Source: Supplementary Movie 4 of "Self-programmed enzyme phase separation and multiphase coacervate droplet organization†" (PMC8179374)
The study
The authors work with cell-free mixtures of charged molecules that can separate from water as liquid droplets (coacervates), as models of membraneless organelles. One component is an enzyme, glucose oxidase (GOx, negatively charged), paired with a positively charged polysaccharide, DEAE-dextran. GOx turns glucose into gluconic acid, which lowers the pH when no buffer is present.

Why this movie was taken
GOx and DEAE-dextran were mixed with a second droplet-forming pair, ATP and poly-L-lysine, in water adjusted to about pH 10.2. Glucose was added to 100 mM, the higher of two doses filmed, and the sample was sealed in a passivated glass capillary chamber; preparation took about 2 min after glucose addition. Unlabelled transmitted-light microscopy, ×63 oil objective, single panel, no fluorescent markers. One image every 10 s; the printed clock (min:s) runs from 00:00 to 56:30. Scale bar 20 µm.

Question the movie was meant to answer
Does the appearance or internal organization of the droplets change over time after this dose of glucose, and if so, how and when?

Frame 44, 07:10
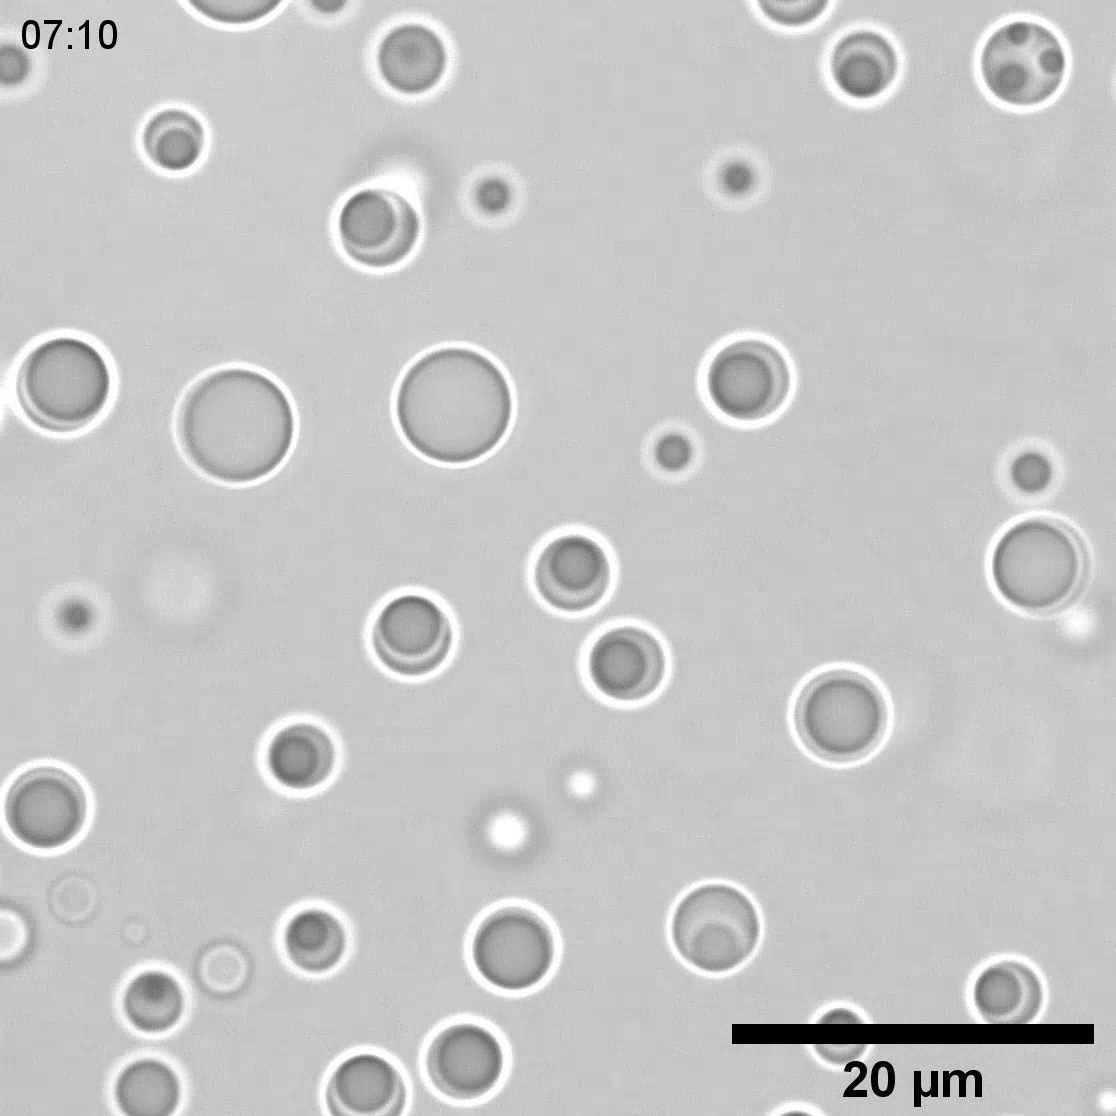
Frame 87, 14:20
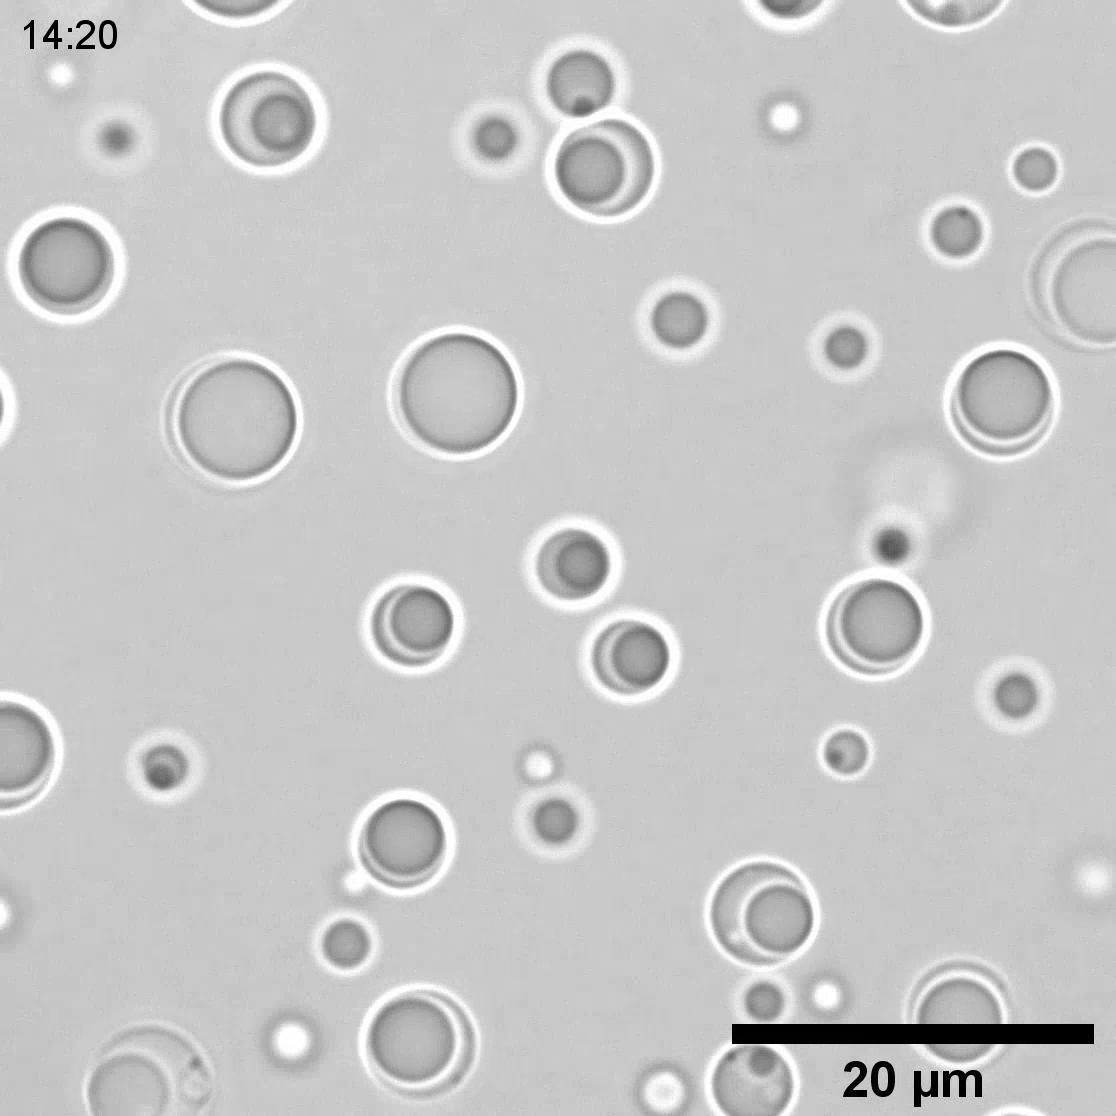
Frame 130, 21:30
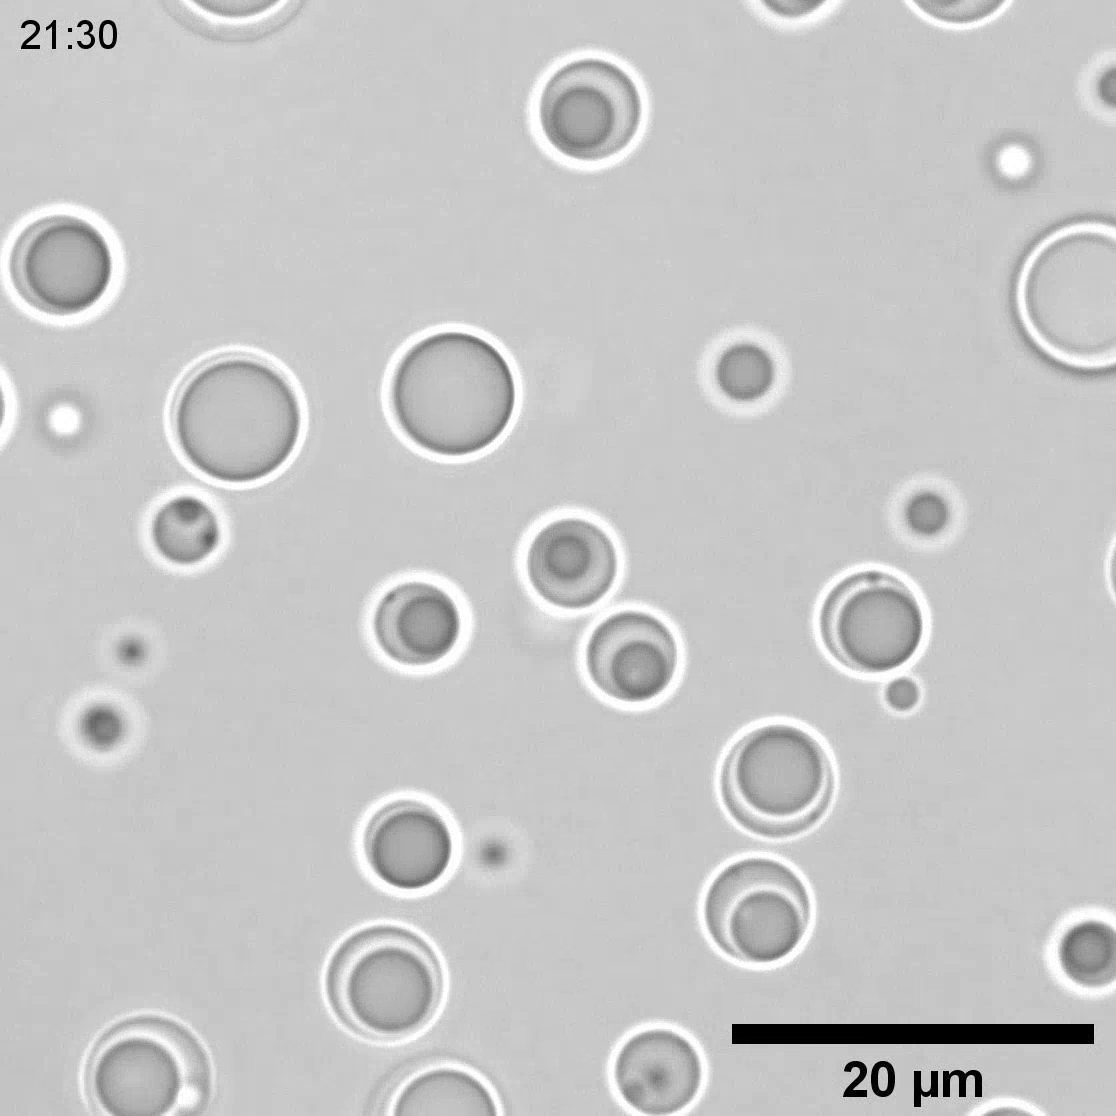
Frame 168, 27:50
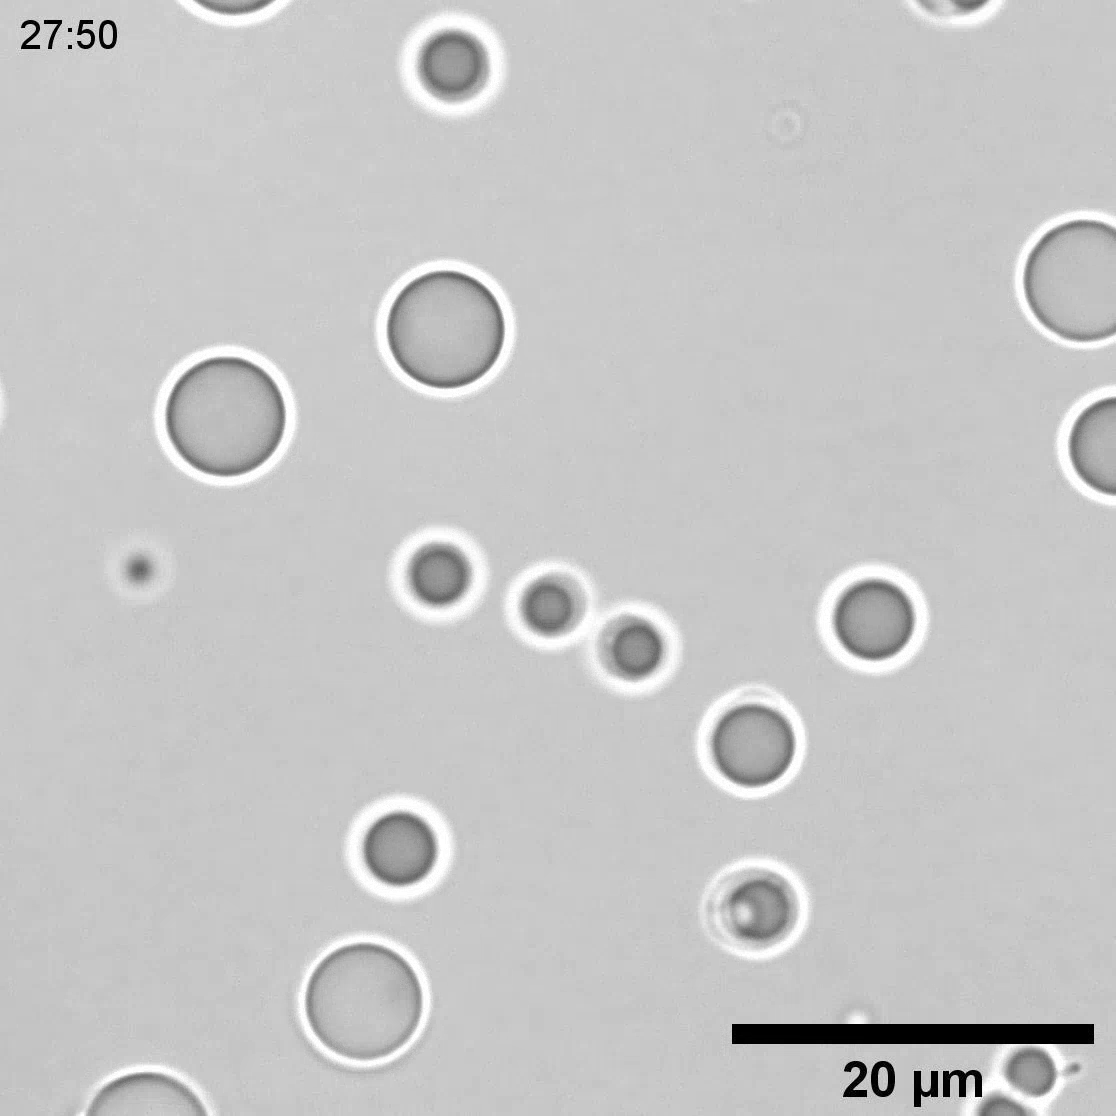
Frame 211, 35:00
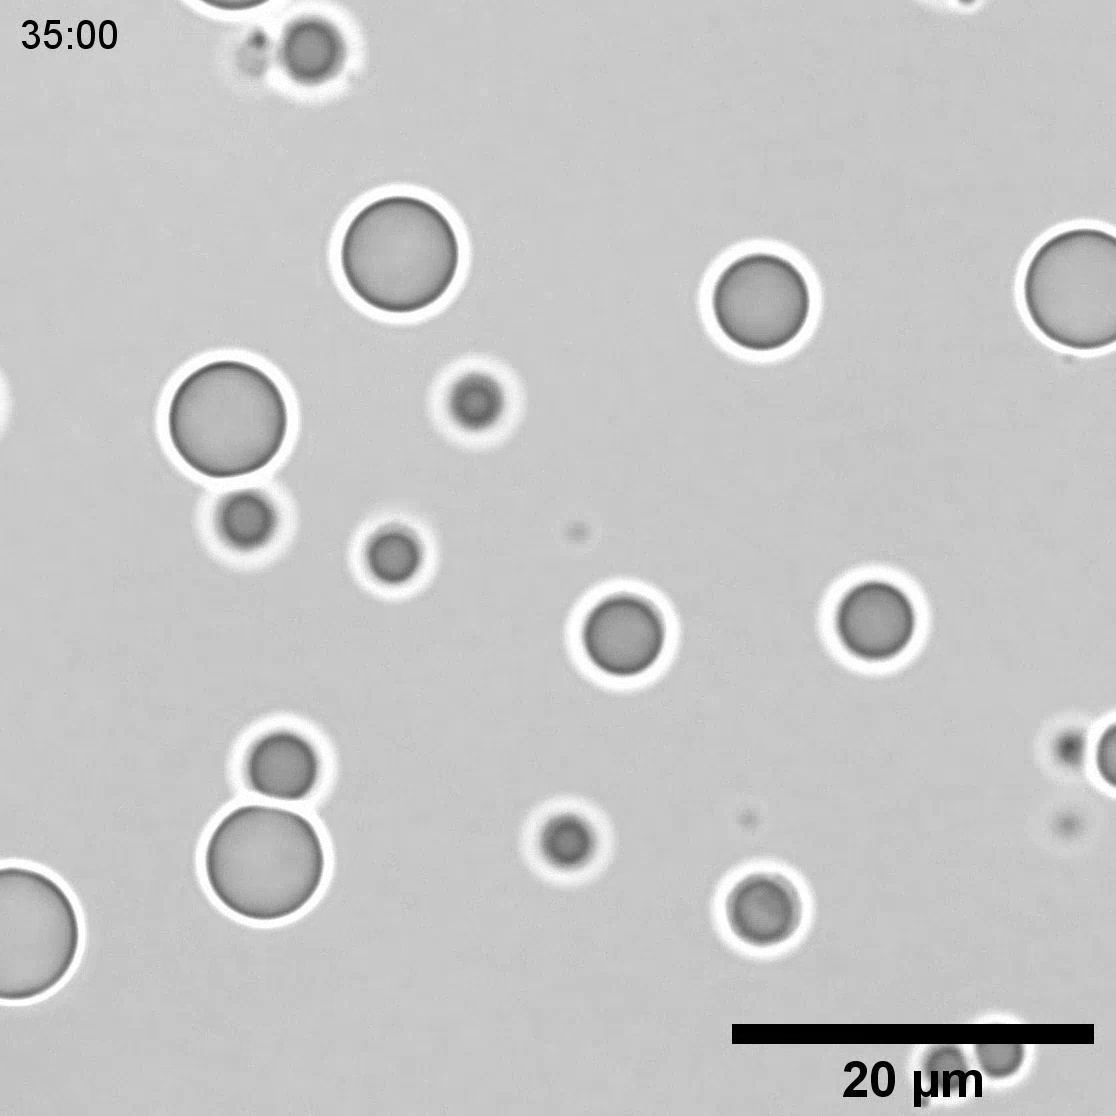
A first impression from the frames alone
Shelled droplets sit almost immobile for about 20 min, then several begin to move as their shells dissolve. Seen: from about 06:20 to 25:40 the central pair, the nested droplet to their left and the right-hand large droplet keep nearly the same places (sub-micrometre to about 1 µm of shift between sampled frames), while small out-of-focus bodies pass by. At 27:20 to 27:50, as shells vanish, the right-hand large droplet shifts by about 2 to 3 µm, and the left nested droplet and the upper member of the pair also leave their places; the droplet below follows after about 29:00. The earlier notes followed shell loss but not this gain in mobility. Inference: the shell liquid, probably GOx/DEAE-dextran with its cationic polymer, wetted or adhered to the passivated glass and anchored the droplets, so its dissolution also detached the cores. Acid could thus control adhesion as well as internal organization. Alternatives are a change in chamber flow at that time, or weaker adhesion of the core liquid itself as pH falls. Stage drift is unlikely, because the left large droplet and one right-hand droplet stay put.

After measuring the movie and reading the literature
Some stuck droplets come loose as shells dissolve
Eight droplets held in place for many minutes inside a second liquid were followed as acid dissolved that liquid: five came loose and wandered by ordinary thermal motion, three stayed stuck, and whether the lost liquid had been the glue is not proven.

Limits first. The glass contact was never imaged, pH was not recorded here, and no movie follows bare ATP/pLL droplets over the same acid range. So the cause of the release is untested.

What is seen is solid. Eight pinned droplets could be followed through shell loss. Before it they jitter by roughly 0.2-0.5 µm per 10 s without getting anywhere, at about 1% of free mobility. Five then take roughly 1 µm steps and diffuse at 16-38% of the bulk value, as expected for spheres near a wall (the wall comparison is inference). Three remain trapped to the end. Across mid-sized droplets, 10 of 12 were pinned at frames 121-140 and 3 of 13 at 181-200.

Flow is an unlikely cause: small free bodies do not speed up and distant droplets move independently. But some drift exists: close pairs correlate, the mobile droplets have a small mean drift, and two tracks are superdiffusive.

Is the shell the anchor? Evidence for: in two droplets the core moves inside a fixed outer boundary, though neither of these was later released. Droplets of shell liquid alone are almost all pinned. At 25 mM glucose, where the outer liquid persists, 82-100% of droplets stay pinned from frame 41 onward.

Evidence against: in this movie about six droplets with visible shells or several cores moved freely while nine others were pinned. At 25 mM about five pinned tracks show no resolvable shell, and one clearly shelled droplet moves. Onset follows shell loss closely only if loss is dated by its end; dated by its midpoint, the correlation is zero and one droplet lags 270 s. All shells vanish in the same few minutes, so a general effect of acid on adhesion predicts nearly the same thing. I give shell anchoring about 50% and the shared pH effect about 35%.

The paper shows formation and loss of the outer phase in Fig. 3f, notes partial wetting of core-free droplets, and coats glass to limit wetting. Figs S10-S12 do not address mobility. I found no mention of pinning or release. The nearest paper opened, PMC12262706, shows that tethering stops the Brownian motion of condensates on PEG glass; PMC10888978 reports that mPEG/BSA coatings often fail. What remains is a timed, enzyme-driven release in five of eight droplets of one movie: a new case of a known kind. Interference-reflection imaging, a Pluronic coating and bare ATP/pLL droplets taken through the same pH range would decide the cause.

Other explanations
A shared pH clock: acid weakens the whole droplet's adhesion (core surface, or an unresolved film) and dissolves the shell in parallel. About 35%. For: pinned Movie 3 droplets without resolvable shells; no correlation with half-shrinkage; below-left droplet released 270 s after half-shrinkage. Against: outer boundary held while core moves; core-free liquid sticks; three cores stay stuck at low pH. An unresolved film would blur this rival into the main explanation.
Chamber flow: about 5%. Small bodies (R < 1.3 µm) do not speed up: 1.73, 1.80, 1.73, 1.69 µm per step before, 1.57, 1.63, 1.38 after. Far pairs are uncorrelated (0.017 overall). Against me: near pairs (< 8 µm) correlate 0.37, rising to 0.49; mobile droplets have a mean drift of -0.17 ± 0.05 µm/frame; two tracks have alpha about 1.3, one travelling 41 µm. So some drift is present, but it does not explain the released droplets' 1 µm random steps.
Damping of a core inside a viscous shell rather than surface attachment: about 5%; shelled droplets can move at 8-27% of bulk, so a shell alone does not immobilise.
Tracking or focus artefact: about 3%; seen by eye, and neighbours stay put. Lag-1 MSD may be inflated by label swaps in touching pairs, and fast tracks break into fragments.
Self-propulsion toward dissolving conditions (PMC11082165): about 2%; motion continues 25 min after shells are gone, and no swimming was seen there below 25 µm radius.

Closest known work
Nearest: PMC12262706 (opened): FUS condensates on PEG glass show whole-droplet Brownian motion that tethering suppresses. Same: mobility reads out attachment. Differs: fixed tethers, no release in time, no second liquid.
PMC10888978 (opened): mPEG/BSA coating often fails to prevent condensate adhesion, while condensates on Pluronic move freely until anchored. Differs: no switch in time. PMC11145189, same title, seen in search only.
PMC11082165 (opened): enzyme-active droplets pinned on one PEG coating, swimming on another. Differs: the coating decides, and drops are larger.
PMC12716314 (opened): pH switches wetting between a DEAE-containing outer phase and inner droplet. Differs: shell-core contact, not glass.
PMC11063173 (opened): wetting between DNA coacervates.
PMC12232295 (search only): proteins controlling multiphase wetting.
What is left as new: release timed by enzyme-made acid in one sample, in 5 of 8 followed droplets.

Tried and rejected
First tracking script returned nothing; rebuilt on 2x binned frames. A profile-based shell measure was contaminated by neighbouring halos; replaced by ring fitting, which still misses the left large droplet's shell loss. A wider linking gate was needed after release. In three droplets the 'core' mask included the shell, so core and outer jitter cannot be separated there. Late threshold 'onsets' of the left large (314) and lower-right (219) droplets were not counted as release because MSD stays trapped. No footprints on the glass were obvious in Movie 4 after shell loss; Movie 2 showed fading outlines. Withdrawn from my first version: that residual GOx at the interface, from Fig. S12, could hold stragglers; the figure reports it at pH 9.5, not at low pH. Also withdrawn: a claim that shell loss per droplet sets the onset within about 90 s; that depends on how shell loss is timed.

